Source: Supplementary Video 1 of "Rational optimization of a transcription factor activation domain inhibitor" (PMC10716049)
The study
The authors examine the androgen receptor (AR), a hormone-activated transcription factor and prostate cancer drug target. They use purified proteins, live-cell imaging, mutants and small molecules to ask how its disordered activation domain works and how it might be inhibited.

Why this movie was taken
It is part of the basic description of the full-length, unmutated receptor in living cells. PC3 human prostate cancer cells, which lack AR of their own, were transiently transfected with AR tagged with eGFP; the amount expressed varies between cells. The single grey channel is eGFP fluorescence, so brightness reports where the receptor is. Cells were treated with 1 nM of the androgen dihydrotestosterone (DHT) and filmed at 37 °C by spinning disk confocal microscopy, one image every 15 s for about 1 h. The printed clock runs from 0.00 to 59.75 min; it probably counts from DHT addition, but this is not stated. Stacks were acquired; whether this shows one plane or a projection is not stated. One panel; scale bar 10 µm.

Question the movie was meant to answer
How, if at all, do the location and texture of the receptor signal in the cell change over the hour after hormone is added?

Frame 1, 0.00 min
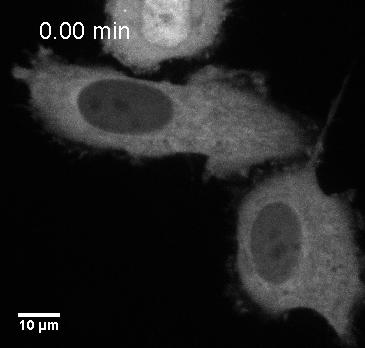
The androgen receptor (AR) is a hormone-gated transcription factor, and at the start of this recording most of it is still waiting in the cytoplasm. From other work, unliganded AR is held by Hsp90-based chaperone complexes; DHT binding to its ligand-binding domain remodels that complex and exposes a nuclear localisation signal, so importins carry the receptor through nuclear pores to bind DNA and recruit coactivators through its disordered N-terminal activation domain. These PC3 cells lack their own AR, so the signal follows only the transfected AR-eGFP, and the experiment tests how 1 nM DHT moves it and whether it then stays dispersed or gathers into clusters.

In the two fully visible cells, AR-eGFP fills the cytoplasm fairly evenly and is lower, but not absent, in the smooth oval nuclei, so the resting pool is mostly cytoplasmic with a minor nuclear fraction. Darker patches inside those nuclei are probably nucleoli, which exclude the receptor. Neither cell shows distinct receptor foci. The partly visible third cell differs: it is brighter, so it probably expresses more AR, and its nucleus already exceeds its cytoplasm and looks mottled. Heavy expression, residual androgen or a faster response to DHT added before imaging could each explain this.

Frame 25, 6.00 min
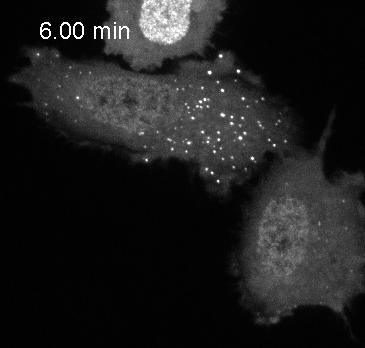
DHT has now released AR for nuclear import, and the response is fast. Both initially dark nuclei are filling by about 1.5 min. The lower cell's nucleus draws level with its cytoplasm at about 3 min and is clearly brighter by 6 min; the elongated cell's nucleus starts further below its cytoplasm, draws level at about 5 min and is only slightly ahead now. The imported receptor is not uniform: from about 2 min it forms a fine mottle that spares the nucleoli, probably reflecting chromatin binding and small clusters.

In the elongated cell, AR also gathers into cytoplasmic foci. The first appear beside the nucleus at about 1.5 min, and dozens crowd the broad cytoplasm on one side of the nucleus by 4 min, brightening as the diffuse signal falls. These are probably condensates of activated receptor that assembles faster than it is imported, though aggregates or vesicle-associated receptor remain possible. The lower cell has only a few faint foci. The brightest cell shows almost none while its nucleus gains further, so expression level alone does not explain foci, and its early nuclear signal looks more like a head start in responding.

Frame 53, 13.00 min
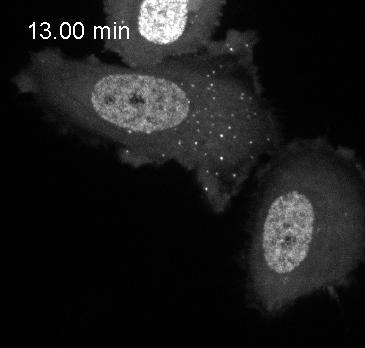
Import now dominates, and AR-eGFP becomes mostly nuclear in all three cells. By 13 min the elongated cell's nucleus is about twice as bright as its cytoplasm and the lower cell's about two and a half times. Both nuclei gain receptor at a similar rate, so the elongated cell trails mainly because it began with a smaller nuclear fraction. Both nuclei show a dense, fine mottle around dark nucleoli, while the cytoplasm dims.

The cytoplasmic foci prove transient. They stay bright to about 8 min, then dim and thin out, vanishing first from the cell's narrower end; the lower cell's few faint ones are nearly gone. Bleaching alone cannot explain this, because the nuclei brighten. The loss fits reversible condensates: as import drains the soluble pool, AR probably falls towards the concentration needed to sustain them, and they release receptor that can then be imported. Stable aggregates now look less likely, though degradation or movement out of focus could remove some foci. None is seen entering a nucleus whole.

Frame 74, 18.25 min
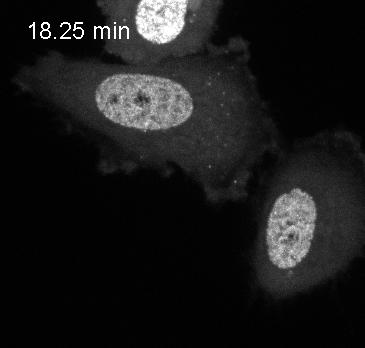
The cytoplasmic AR condensates of the elongated cell have almost completely dispersed. Dozens were still visible at 13 min; they fade progressively across the cytoplasm, leaving fewer than ten distinct ones by 18.25 min. They dim without visibly merging into larger bodies, and the surrounding cytoplasm does not brighten. That fits gradual dissolution, with the released receptor being imported, although degradation could still contribute.

Net import continues, only a little slower than before: both fully visible nuclei brighten by nearly a fifth over these five minutes, while diffuse cytoplasmic AR falls by a similar fraction. The dim cytoplasmic pool that remains may be receptor still awaiting import, newly made or exported.

The nuclear mottle persists while the cytoplasmic foci disappear, probably because nuclear AR is more concentrated and held by chromatin. Its grain is essentially unchanged in both cells, so the added receptor appears to fill an existing chromatin pattern. Large discrete nuclear foci have not formed.

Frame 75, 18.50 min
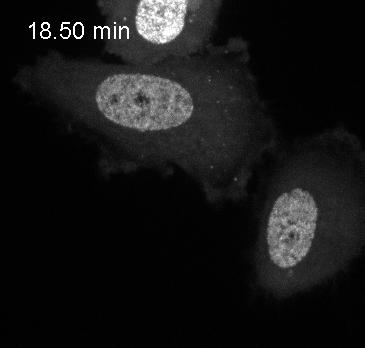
AR distribution does not measurably change over these 15 s: the receptor stays mostly nuclear, excluded from nucleoli, with a dim diffuse cytoplasmic pool. Nuclei and cytoplasm both dim by roughly a sixth, so the ratio between them holds. Nuclear export would have brightened the cytoplasm as the nuclei dimmed, so this is more likely an imaging fluctuation than receptor movement or loss.

A few cytoplasmic foci survive in the elongated cell, including two near its lower protrusion that can be matched between frames after small shifts. These remnants therefore last longer than one imaging interval and are probably mobile within the cytoplasm, consistent with gradual rather than abrupt clearance. Whether they are slow-dissolving condensates or a more stable minority, such as aggregates, cannot be judged yet.

The nuclear mottle dims with everything else but keeps its contrast, so the way AR is arranged on chromatin is also unchanged.

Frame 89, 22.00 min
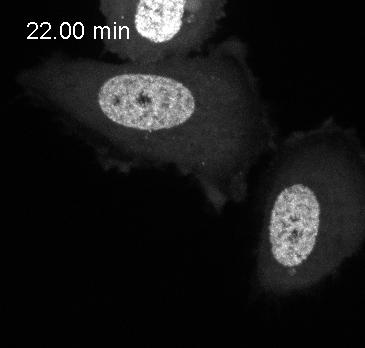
The last cytoplasmic AR condensates of the elongated cell are now dissolving one by one, which helps with the question left open at 18.50 min. The two foci near its lower protrusion can be followed for several minutes: one, in the ruffled edge, fades from about 21 min and is faint by 22 min, while the other remains distinct. They neither fuse nor move to the nucleus. Piecemeal fading favours slow-dissolving condensates for most foci, but the survivor shows that lifetimes differ widely; the protrusion also narrows to a point over the same minutes, so foci could be leaving the focal plane.

Nuclear AR keeps its fine mottle and its exclusion from nucleoli, with no large foci. Import is still under way: compared with 18.25 min, before the brief dimming, both fully visible nuclei are slightly brighter, by under a tenth, and the diffuse cytoplasmic pool is lower. The receptor is therefore approaching, but has not reached, a balance between chromatin retention, continued import and exchange with the cytoplasm.

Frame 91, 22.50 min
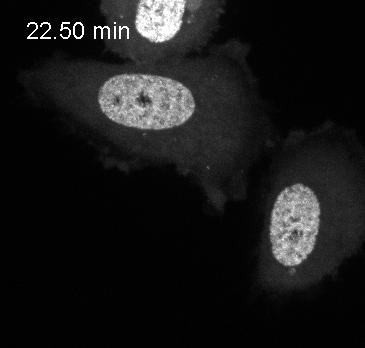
AR distribution does not visibly change over these 30 s, because import is now too slow to show in so short a time: the receptor remains mostly nuclear, finely mottled and excluded from nucleoli, with no large nuclear foci. Nuclei and cytoplasm dim together at 22.25 min and recover by 22.50 min, too briefly for import or export to explain, so this is an imaging fluctuation like the one at 18.50 min.

In the elongated cell, the brighter focus near the lower protrusion is still distinct, and its fainter neighbour in the ruffled edge is barely visible. The distinct one shifts first towards the protrusion, by about 1.5 µm in 15 s, then sideways, wandering rather than heading for the nucleus, as a small body jostled in the cytoplasm would. Another small focus lingers beside the nucleus. A speck touching the nuclear edge at 22.00 min is gone, but whether it dispersed, moved or left focus is unclear. Most condensates dissolved within about 15 min, but a few remnants are more persistent, perhaps slower-dissolving condensates or vesicle-associated receptor.

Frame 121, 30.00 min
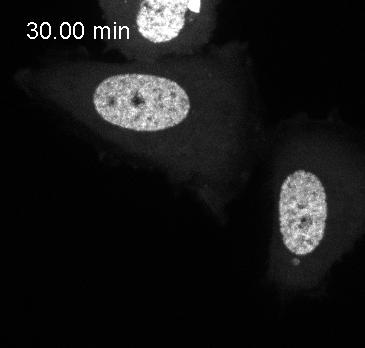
AR is still moving slowly into the nucleus. Between 22.50 and 30 min both fully visible cells lose roughly a quarter of their diffuse cytoplasmic AR-eGFP while their nuclei brighten by a further 6 to 9%. Uniform bleaching would dim both compartments, so this is a slow tail of import, although cell thinning or receptor degradation could contribute to the cytoplasmic loss.

The elongated cell's distinct focus near its lower protrusion drifts towards the tip and outlasts the early condensates, staying visible to about 29 min and only faintly at 30 min. Slow dissolution fits, but the protrusion is also reshaping, so loss of focus may contribute. Another faint speck remains in the broad cytoplasm. Nuclear AR stays finely mottled around nucleoli, without large foci.

In the brightest cell, a dim body beside the nucleus becomes brighter than the nucleus within about a minute, between 23.25 and 24.25 min. The main nuclei took many minutes to fill, so ordinary import into a micronucleus is unlikely to be this quick; a nuclear lobe entering the plane or an aggregate is more plausible, and the field edge cuts it off. The lower cell's small juxtanuclear body moves with its nucleus, perhaps a micronucleus.

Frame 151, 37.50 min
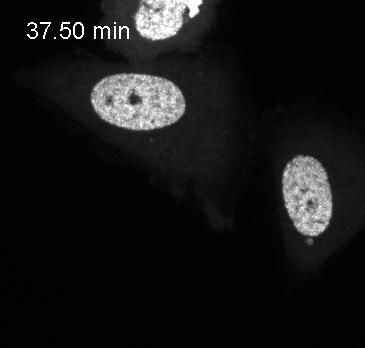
The androgen receptor stays in its chromatin-rich nuclear state while the cytoplasmic pool keeps shrinking slowly. In both fully visible cells, diffuse cytoplasmic AR-eGFP falls further by 37.50 min; the elongated cell's nucleus still gains slightly, by about 4%, whereas the lower cell's has stopped gaining. Continued import or retention with little export fits this, though cell thinning or receptor turnover could add to it. Nuclear AR remains finely mottled around nucleoli, and no large foci form.

The elongated cell keeps two small foci: the speck in the broad cytoplasm persists, and another below the nucleus becomes distinct from about 33.5 min. Whether the second one formed there or moved into focus is unclear, and no second wave of condensation follows.

The lower cell's nucleus advances by about a fifth of its length and tilts as the cytoplasm behind it narrows, probably through migration. Its small body keeps pace at the trailing pole, supporting a micronucleus or nuclear bleb. The brightest cell's juxtanuclear body becomes irregular and lobed, making a simple round micronucleus less likely.

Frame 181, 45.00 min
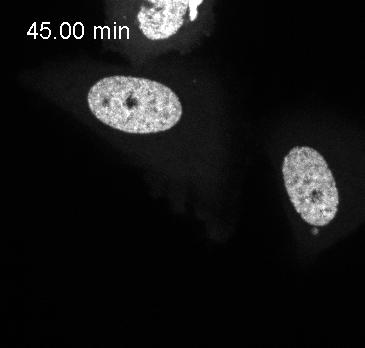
The receptor's hormone-bound state is being maintained rather than remodelled: AR-eGFP stays concentrated in all three nuclei as a fine mottle that spares the nucleoli, and no large nuclear foci form. The elongated cell's cytoplasm loses roughly another fifth of its weak signal while its nucleus stays as bright, so bleaching is not the main cause there; retention, probably on chromatin, with a trickle of import fits, and thinning or turnover could add to it. The lower cell's nucleus is level or very slightly dimmer, so its uptake has ended.

In the elongated cell, the speck below the nucleus weakens from about 39 min and is lost by about 42 min, but the one in the broad cytoplasm persists to 45 min, drifting in step with the nucleus. A body this long-lived fits vesicle-associated receptor or a small aggregate better than the early condensates, which dissolved within minutes, although a slowly dissolving condensate is not excluded.

The cells remain motile. The lower cell's nucleus keeps advancing and tilting with its small body at the trailing pole, still consistent with a micronucleus or bleb. The elongated cell's nucleus turns slightly as its lower margin extends finger-like protrusions.

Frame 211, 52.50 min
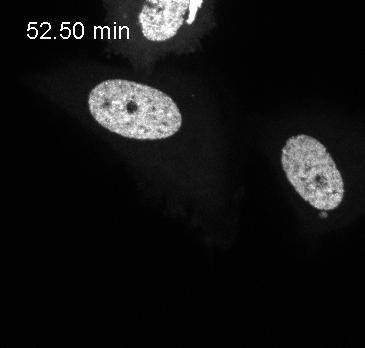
The nuclear receptor is on a plateau: activated AR stays nuclear, finely mottled and excluded from nucleoli, with no large foci even after most of an hour. The elongated cell's cytoplasm dims further while its nucleus holds steady. Uniform bleaching or defocus would have dimmed both, so a last trickle of import, too small to register in the large nuclear pool, local thinning or receptor turnover is likelier. The lower cell's nucleus dims by about 5%, so no further gain is established there. A stable pattern does not mean immobile receptor. In LNCaP cells, AR in nuclear foci recovers after bleaching with a half-time of about 4 s, though only about half of it is mobile (PMC9841400); this movie cannot measure exchange.

What still changes is mostly cell movement. The lower cell's nucleus advances and tilts as its trailing cytoplasm retracts, supporting migration, and its small body stays at the rear pole. In the elongated cell, the nucleus rotates slightly and the persistent cytoplasmic speck, now fainter, shifts in the same sense, perhaps carried by shared cytoskeletal movement. The brightest cell extends ragged protrusions without redistributing its nuclear AR.

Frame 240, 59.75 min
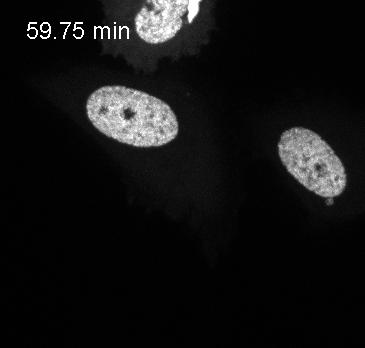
The receptor ends the hour in the plateau it had reached: hormone-activated AR stays nuclear, finely mottled and excluded from nucleoli in both fully visible cells, and neither large nuclear foci nor new cytoplasmic condensates form. Nuclear brightness varies little, so any remaining import or export is too small to see here. Over the hour, the main change was fast nuclear import, with transient cytoplasmic foci prominent in only one cell. The lasting fine mottle probably reflects chromatin-bound receptor and small clusters, but the movie cannot separate these.

The elongated cell's persistent speck survives, faintly, to the end, so it is unlike the early condensates. It moves sideways while the nucleus shifts towards the lower margin, which weakens my suggestion that shared cytoskeletal movement carries both.

Cell movement continues independently of AR distribution. The lower cell's nucleus advances and tilts with its small body still at the rear pole, supporting a physical link such as a bleb or tethered micronucleus. The elongated cell draws its lower margin into a narrower tip.

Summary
The androgen receptor waits mostly in the cytoplasm, held (from other work) by chaperones until DHT exposes its nuclear localisation signal. At 0 min both fully visible cells show this state, with smooth, dim nuclei; the brightest cell's nucleus is already ahead.

Import is visible by about 1.5 min. The nucleus draws level with the cytoplasm at about 3 min in the lower cell and about 5 min in the elongated cell, which starts with a smaller nuclear fraction but gains at a similar rate. Receptor inside the nuclei forms a fine mottle that spares nucleoli, probably chromatin-bound receptor and small clusters.

In the elongated cell, the first cytoplasmic foci appear at about 1.5 min and dozens by 4 min; they fade from about 8 min and are nearly gone by 18.25 min. They are probably condensates that dissolve as import drains the soluble pool. A few specks outlast them, one faintly to the end.

The nuclei keep gaining receptor more slowly, to about 30 min in the lower cell and about 40 min in the elongated one, then hold a plateau, with slight late dimming in the lower cell. The elongated cell's cytoplasm dims slowly to the end, and the cells keep moving.

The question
Location is answered clearly: the receptor moves from mostly cytoplasmic (0 min) to mostly nuclear in both fully visible cells by 13 min, with a slow tail of import afterwards, and stays there to 59.75 min.

Texture is answered partly. The smooth nuclear signal becomes a fine mottle around nucleoli within about 4 min, during import, and lasts without large foci; cytoplasmic foci are transient and prominent in one cell. The movie cannot tell condensates from chromatin binding, because it has no DNA marker or exchange measurement. With three cells, one cropped and already partly nuclear at the start, variability between cells is not established. The study's two other movies also use only DHT-treated cells, so dependence on DHT is not shown by them either.

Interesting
1. Cytoplasmic foci form before import finishes, abundantly in the cell that starts with the smallest nuclear fraction and barely in the brightest. Activated receptor may condense while it is still waiting in the cytoplasm. The study's other movies support this: receptor without its nuclear localisation signal stays cytoplasmic, and its foci persist for the hour, becoming fewer and larger; a second unmutated-receptor cell keeps dozens of foci to about 20 min and loses nearly all by 30 min as its nucleus fills. That import clears the foci is now fairly likely, although each comparison shows one cell. Why cells differ in number of foci remains open; many cells sorted by starting concentration and nuclear fraction would test it, photobleaching would test fluidity, and photoconverting foci would show whether their receptor reaches the nucleus.

2. A dim body beside the brightest cell's nucleus becomes brighter than the nucleus within about a minute (23.25 to 24.25 min) and later becomes irregular. Ordinary import is probably too slow to explain this. It could be an aggregate, a nuclear lobe entering focus or an abnormal micronucleus; confidence in any one is low. Full stacks with DNA and lamin labels, plus an aggregation marker, would separate these.

3. The lower cell's small receptor-containing body stays at the nucleus's trailing pole from about 13 to 59.75 min while the nucleus advances and tilts. It holds about half the nuclear brightness while the cytoplasm around it empties, so it retains receptor. The physical link is fairly likely; a bleb or tethered micronucleus is plausible. DNA, lamin and nuclear-pore labels would identify it, and bleaching it would show whether it exchanges receptor with the nucleus.

